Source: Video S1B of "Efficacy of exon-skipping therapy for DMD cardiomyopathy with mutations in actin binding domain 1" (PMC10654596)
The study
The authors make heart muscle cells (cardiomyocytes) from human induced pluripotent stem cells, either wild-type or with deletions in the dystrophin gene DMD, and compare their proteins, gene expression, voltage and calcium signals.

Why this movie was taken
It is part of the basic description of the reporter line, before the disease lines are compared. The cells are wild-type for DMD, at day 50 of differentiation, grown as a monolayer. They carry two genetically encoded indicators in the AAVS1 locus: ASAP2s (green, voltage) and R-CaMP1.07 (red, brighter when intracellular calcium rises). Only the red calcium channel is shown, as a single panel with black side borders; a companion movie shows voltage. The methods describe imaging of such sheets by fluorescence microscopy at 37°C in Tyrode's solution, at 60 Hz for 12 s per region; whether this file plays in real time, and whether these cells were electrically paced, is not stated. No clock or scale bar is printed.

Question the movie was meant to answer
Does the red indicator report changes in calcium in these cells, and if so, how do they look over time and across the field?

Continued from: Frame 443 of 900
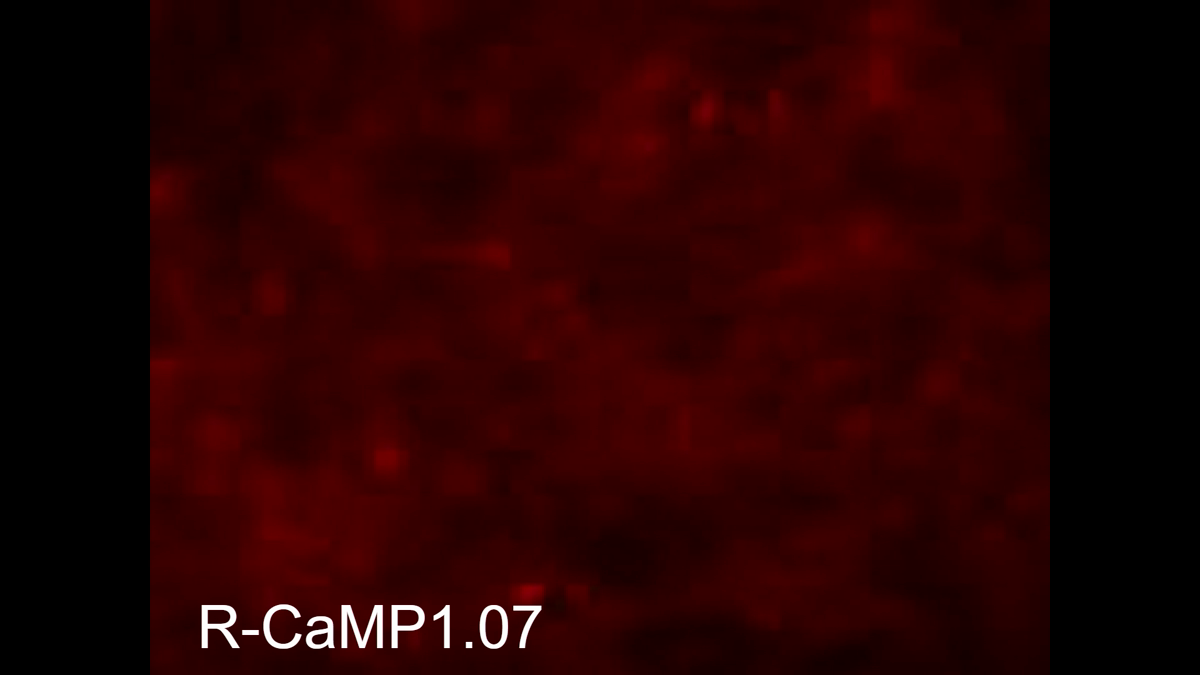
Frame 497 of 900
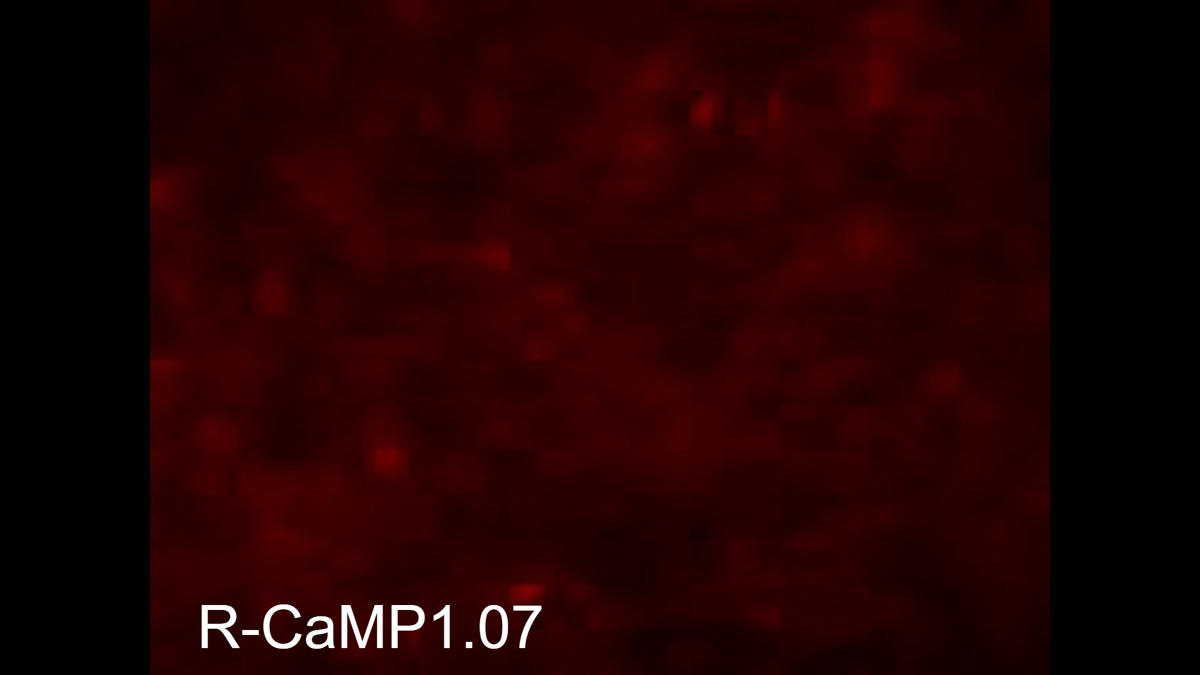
The cardiomyocytes have passed the crest of the second beat and are clearing calcium again. R-CaMP fluorescence climbs to a rounded top near frame 459, then falls in the lower-left patch, the centre and the far side together, and by frame 497 about 60% of the transient has gone. Release and removal roughly balance at the top; afterwards SERCA and the sodium-calcium exchanger probably take over as ryanodine receptors and L-type channels close.

The crest comes about 224 frames after the first full beat's crest, matching the 223 frames between upstrokes, so the beats look regular, whether self-paced or driven. Its height above rest is about 6% smaller, while the resting level has hardly changed. Bleaching of the responsive indicator over a steadier background is a likely cause, but a slightly smaller calcium release would look the same. No region lags clearly or releases calcium a second time during the decline. The compact spots crest and dim with the sheet, keeping most of their extra brightness.

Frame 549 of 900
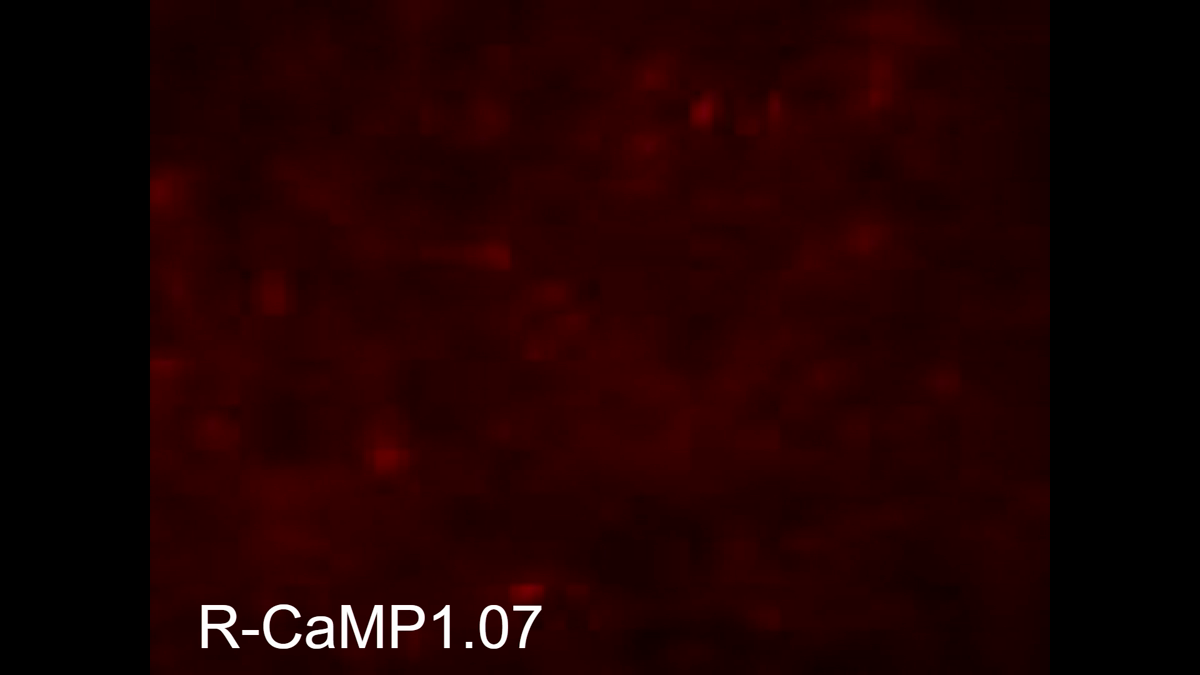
The cardiomyocytes are carrying the second beat's calcium down towards diastole, and nothing has re-excited them. R-CaMP fluorescence sinks in small, even steps across the sheet, most in the lower-left patch and less in the centre and on the far side, with no region rising or stalling. SERCA and the sodium-calcium exchanger are probably still removing calcium, with the indicator's slow unbinding adding to the tail.

The fall has now lasted about 90 frames from the crest and is about nine tenths complete, much like the first beat at the same stage, so clearance appears to repeat from beat to beat. Again no second release interrupts it. The compact spots lose light as well, but as a smaller share of their brightness, and so stand out once more. If the spacing of about 223 frames holds, the sheet should stay low and fire again near frame 646.

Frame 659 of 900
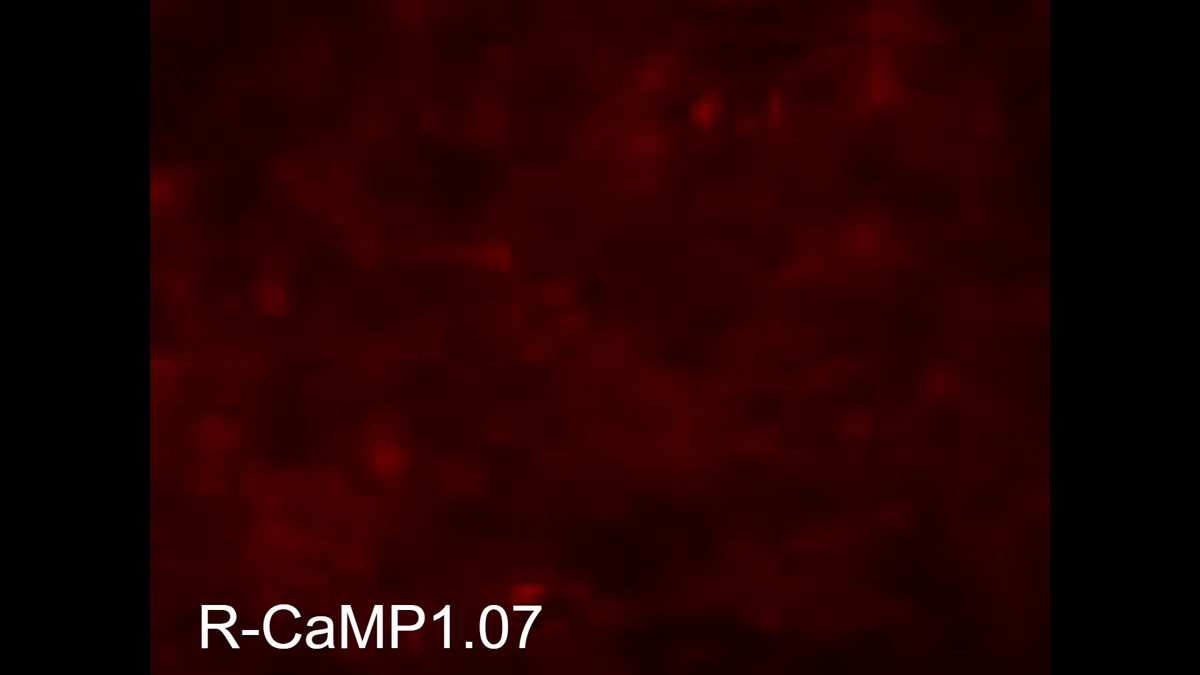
The cardiomyocytes have passed through diastole and fired a third time. R-CaMP fluorescence slips a little further, then stays low and nearly flat until about frame 649, when it turns up. By frame 659 it has regained nearly half of the last beat's amplitude in the lower-left patch, the centre and the far side. The sarcoplasmic reticulum is therefore probably releasing calcium across the sheet again, having refilled during the quiet phase, in which no region fired early or alone.

This upstroke begins about 226 frames after the second, two or three frames later than an exact repeat of the first interval. Three nearly even upstrokes indicate a steady rhythm, but a stable intrinsic pacemaker and external pacing both remain possible. The lower-left patch again gains the most light, while the regions leave baseline within about two frames of each other, so no point of origin is resolved. The compact spots brighten along with the sheet, though by a smaller share of their own brightness.

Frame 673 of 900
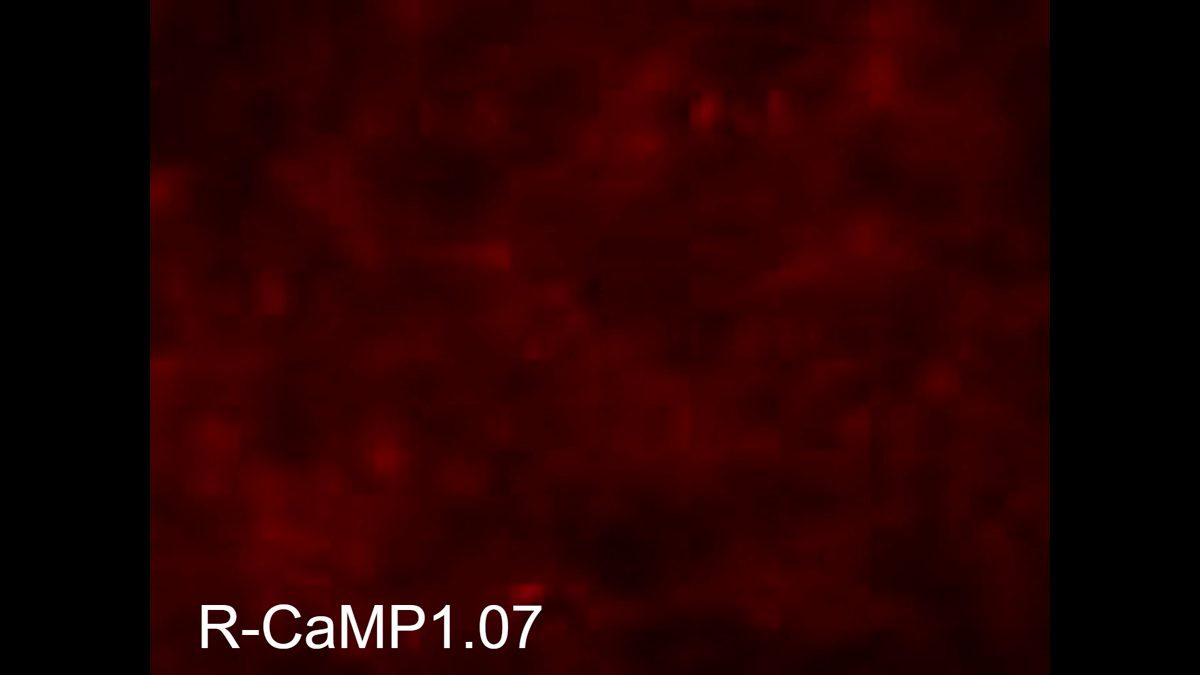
The cardiomyocytes are still raising cytosolic calcium in the third beat and have not yet reached its crest. R-CaMP fluorescence adds roughly another third of a transient in these 14 frames, in the lower-left patch, the centre and the far side together, and no region falls. Calcium entry and ryanodine-receptor release therefore probably still exceed SERCA and exchanger removal, though slow indicator binding could prolong the climb.

If the spacing of about 224 to 226 frames holds, the crest should come around frames 683 to 685, so this rise fits the second beat's timing. The lower-left patch gains the most light, but the far side gains in the same proportion to its resting level. The two regions are thus equally far along their transients, as expected of near-synchronous activation, and no moving front is visible. The compact spots also rise, proportionally less.

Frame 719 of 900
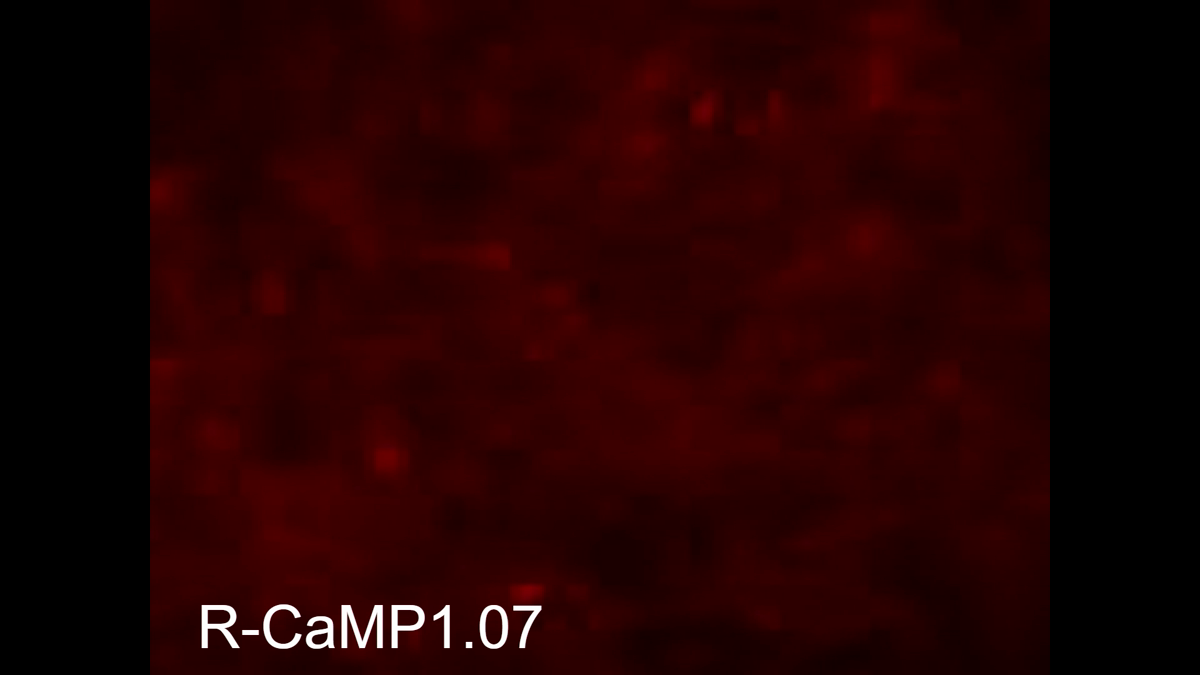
The cardiomyocytes have topped the third beat and are clearing calcium again. R-CaMP fluorescence rises further to a rounded crest near frame 685, then sinks in the lower-left patch, the centre and the far side. The switch from net release to net removal by SERCA and the sodium-calcium exchanger is therefore again shared by the sheet, and by frame 719 about half of the transient has gone.

The crest falls at the predicted time, about 226 frames after the second. Three crests at nearly equal spacing make a steady rhythm firmer, though they cannot tell an intrinsic pacemaker from pacing. The transient is again about 6% smaller than the one before, which fits gradual bleaching of the responsive indicator, or a slowly shrinking release. The far side crests and fades with the patch. The compact spots dim from the crest as well, but remain brighter than the cells around them.

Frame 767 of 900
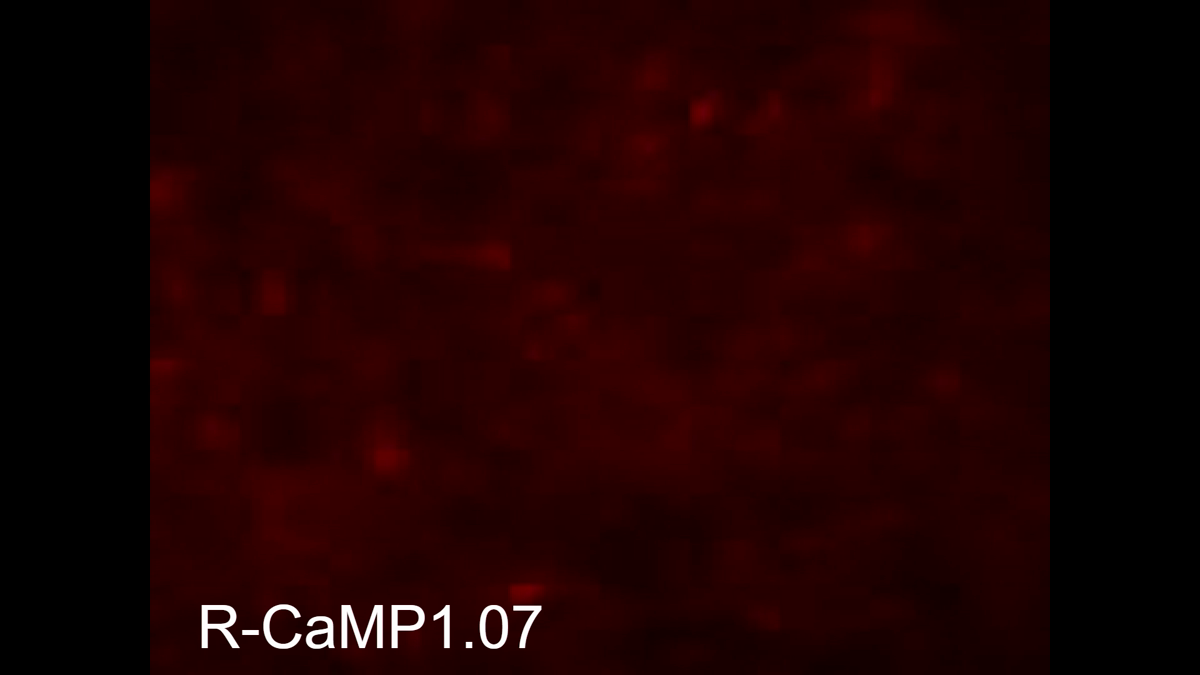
The cardiomyocytes are clearing the third beat's calcium and nearing diastole, with no new excitation. R-CaMP fluorescence sinks in small, even steps through the diffuse signal of the lower-left patch, the centre and the far side, and no region rises, stalls or lags clearly. SERCA and the sodium-calcium exchanger are probably still lowering cytosolic calcium, with the indicator's unbinding drawing out the tail.

About 80 frames past the crest, the sheet has dimmed much as it had at this stage of the first two beats, and again without a shoulder or second release. Three similar declines suggest that calcium handling is stable from beat to beat, although the dim signal would hide small differences. The compact spots again outlast the fading around them. If the spacing of about 225 frames holds, the sheet should stay low and then fire near frames 865 to 885, with its next crest falling just beyond the end of the movie.

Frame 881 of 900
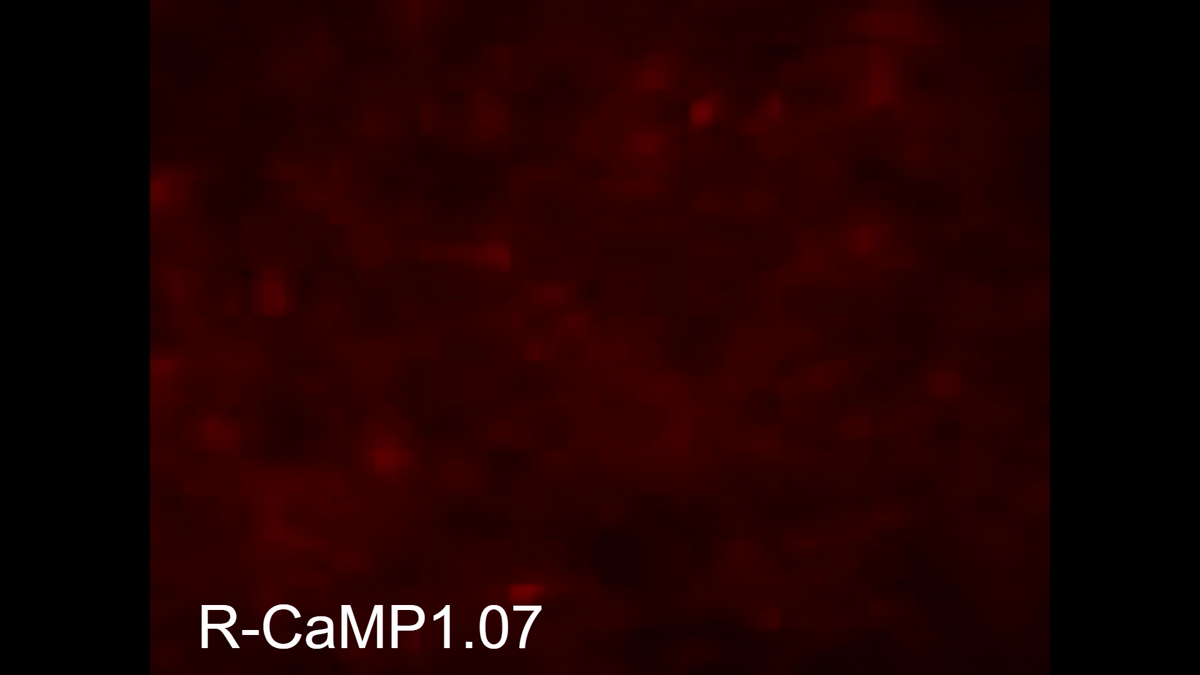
The cardiomyocytes have finished clearing the third beat, rested, and begun a fourth. R-CaMP fluorescence slips very slowly, then stays low and nearly flat until about frame 876, as expected while SERCA and the sodium-calcium exchanger offset leak. By frame 881 it has gained about a quarter of the last beat's amplitude, in the lower-left patch, the centre and the far side, so L-type calcium entry and ryanodine-receptor release have probably resumed. The sheet is on the early, steep part of the transient.

The upstroke falls inside the predicted window. The three intervals between upstrokes are about 223, 226 and 227 frames, so the rhythm is regular but lengthens by nearly 2%. That small drift suits spontaneous pacemaking somewhat better than a fixed stimulator, though it does not exclude pacing. No region fired alone during diastole. The lower-left patch's stronger gain again fits a larger local signal, because the far side starts rising within about two frames of it. The compact spots have begun to rise unevenly, three of the four brightest but not yet the one beside the patch.

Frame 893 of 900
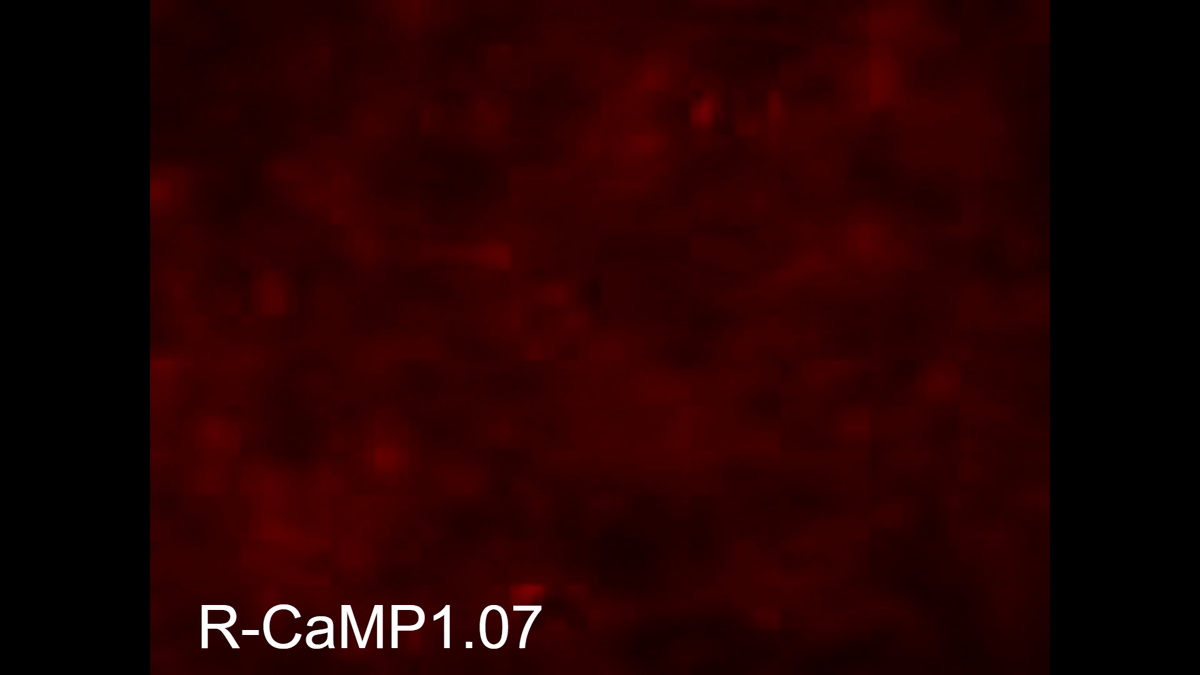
The cardiomyocytes are driving the fourth beat's calcium release across the whole sheet and have not reached its crest. R-CaMP fluorescence climbs at a steady pace, adding over a third of a full transient by frame 893. The lower-left patch gains the most light, and the centre and the far side are clearly brighter too. Calcium entering through L-type channels and released by ryanodine receptors is therefore probably still outpacing SERCA and the sodium-calcium exchanger, with indicator binding smoothing the climb.

No front moves outward from the lower-left patch, and the far side rises in at least the same proportion to its resting level. The patch's apparent head start thus still fits a larger signal that becomes visible sooner, although conduction too fast to resolve, or a shared stimulus, would look the same. The neighbouring compact spot now brightens as well, by about as much as the sheet's average. At the established spacing, the crest should fall just after the movie ends.

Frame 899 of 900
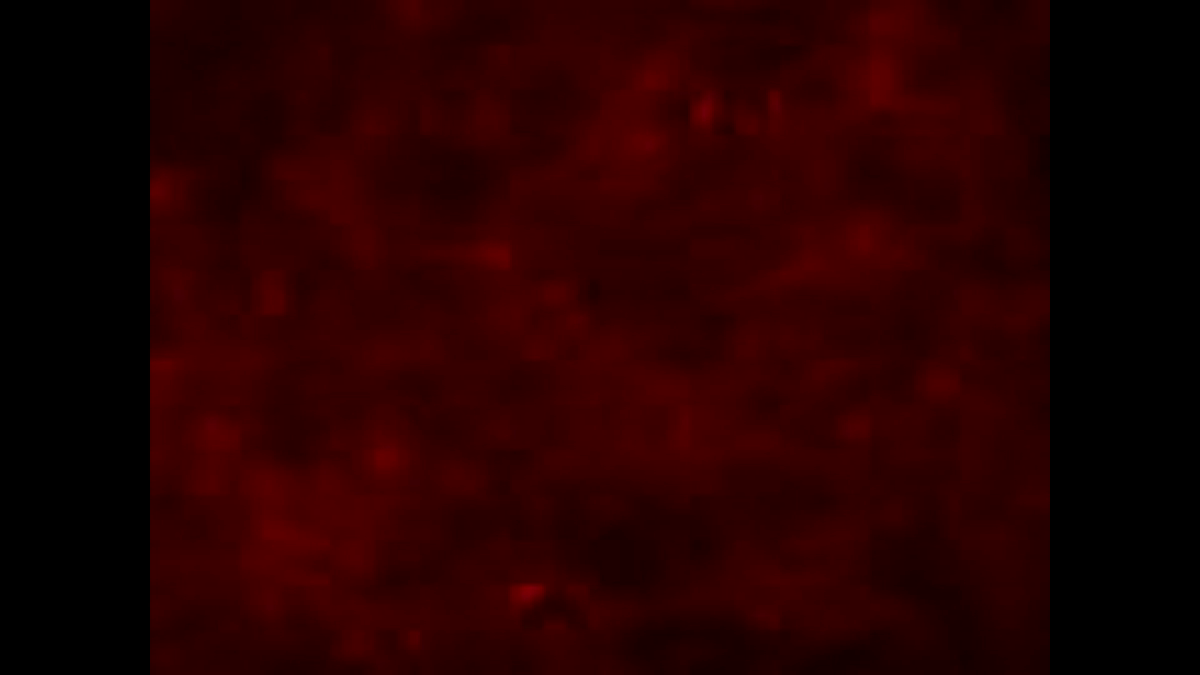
The cardiomyocytes are still raising their cytosolic calcium in the fourth beat, and the movie ends before the crest. R-CaMP fluorescence climbs about another eighth of a transient in these six frames, in the lower-left patch, the centre and the far side together, and has reached roughly three quarters of the last beat's height. Calcium release and entry therefore probably still exceed removal by SERCA and the sodium-calcium exchanger.

Over the whole movie, the indicator behaves as a calcium reporter should: after the crest of a beat already under way, the signal rose four more times at nearly regular spacing. In the three of these beats followed past their crest, half of the fall took nearly three times as long as half of the rise. The sheet shared each transient without a resolved front or separate local firing, as expected of well-coupled cells or a common stimulus. Local amplitude differed consistently, and the compact spots cycled with the sheet on top of a steady extra brightness. Transients shrank by about 6% per beat, probably through bleaching. Calcium amounts, rates in seconds and the source of the rhythm remain unknown.

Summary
This sheet of wild-type iPSC-derived cardiomyocytes cycles calcium between the cytosol, the sarcoplasmic reticulum and the outside. In such cells, L-type calcium entry and ryanodine-receptor release raise cytosolic calcium, and SERCA refills the store [PMC3069979]; the sodium-calcium exchanger exports the rest. R-CaMP1.07 reports only the cytosolic calcium.

The movie opened late in the rise of one beat, which crested near frame 17 and faded into diastole by about frame 187. Four new upstrokes began near frames 200, 423, 649 and 876, with intervals of about 223, 226 and 227 frames. Crests followed near frames 235, 459 and 685; the fourth rise was unfinished at the end. Each rise took about 36 frames. The signal lost half its height about 33 frames after the crest and nine tenths after about 87, partly because of indicator kinetics. The main regions began each rise within about two frames of each other, with no resolved front and no local firing between beats. Transients shrank by about 6% per beat while the resting level fell only about 1% per beat or less.

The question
Partly, with a clear yes for the main point. R-CaMP fluorescence rises and falls repeatedly, as expected for beat-linked calcium. It is low at frame 187, high at 235, mostly gone by 279, and repeats this around 421–549 and 641–767. The renewed rises rule out bleaching as the main cause, and unequal proportional changes across the field make flickering illumination unlikely. Each transient rises faster than it falls and is shared by distant regions. The lower-left patch gains the most light, but relative to resting brightness the far side changes about as much. The movie alone does not prove calcium specificity, because voltage and a calcium-blocking control are not shown. Calcium amounts, seconds, conduction and the source of the rhythm stay unanswered.

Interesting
1. The lower-left patch gave the largest signal in every beat. The companion voltage movie shows the same field, and its ASAP2s step varies from place to place almost exactly as the calcium transient does (correlation 0.95). That points to more indicator, or more or better-focused responding cells in the patch, rather than a special calcium release. I am fairly sure of the match, less of its cause. Calibrating with ionophore and staining for indicator would test it.

2. Several compact spots rise and fall with the sheet, but as a smaller share of their brightness, so a steady bright excess seems to sit under or over cycling cells. They are bright in the ASAP2s movie too, with a weaker voltage change. Debris, rounded cells or trapped indicator are possible. Viability dye, troponin staining and an empty-channel image would help identify them.

3. The rhythm was steady but slowed by nearly 2%, and the companion recording beat every 203–206 frames. If both play at the same speed, this favours spontaneous beating over one fixed pacing rate; that is a moderate inference. The shrinking transients are probably bleaching, though reduced release is not excluded. Stimulus records, simultaneous ASAP2s imaging and a faster calcium indicator would test these points.

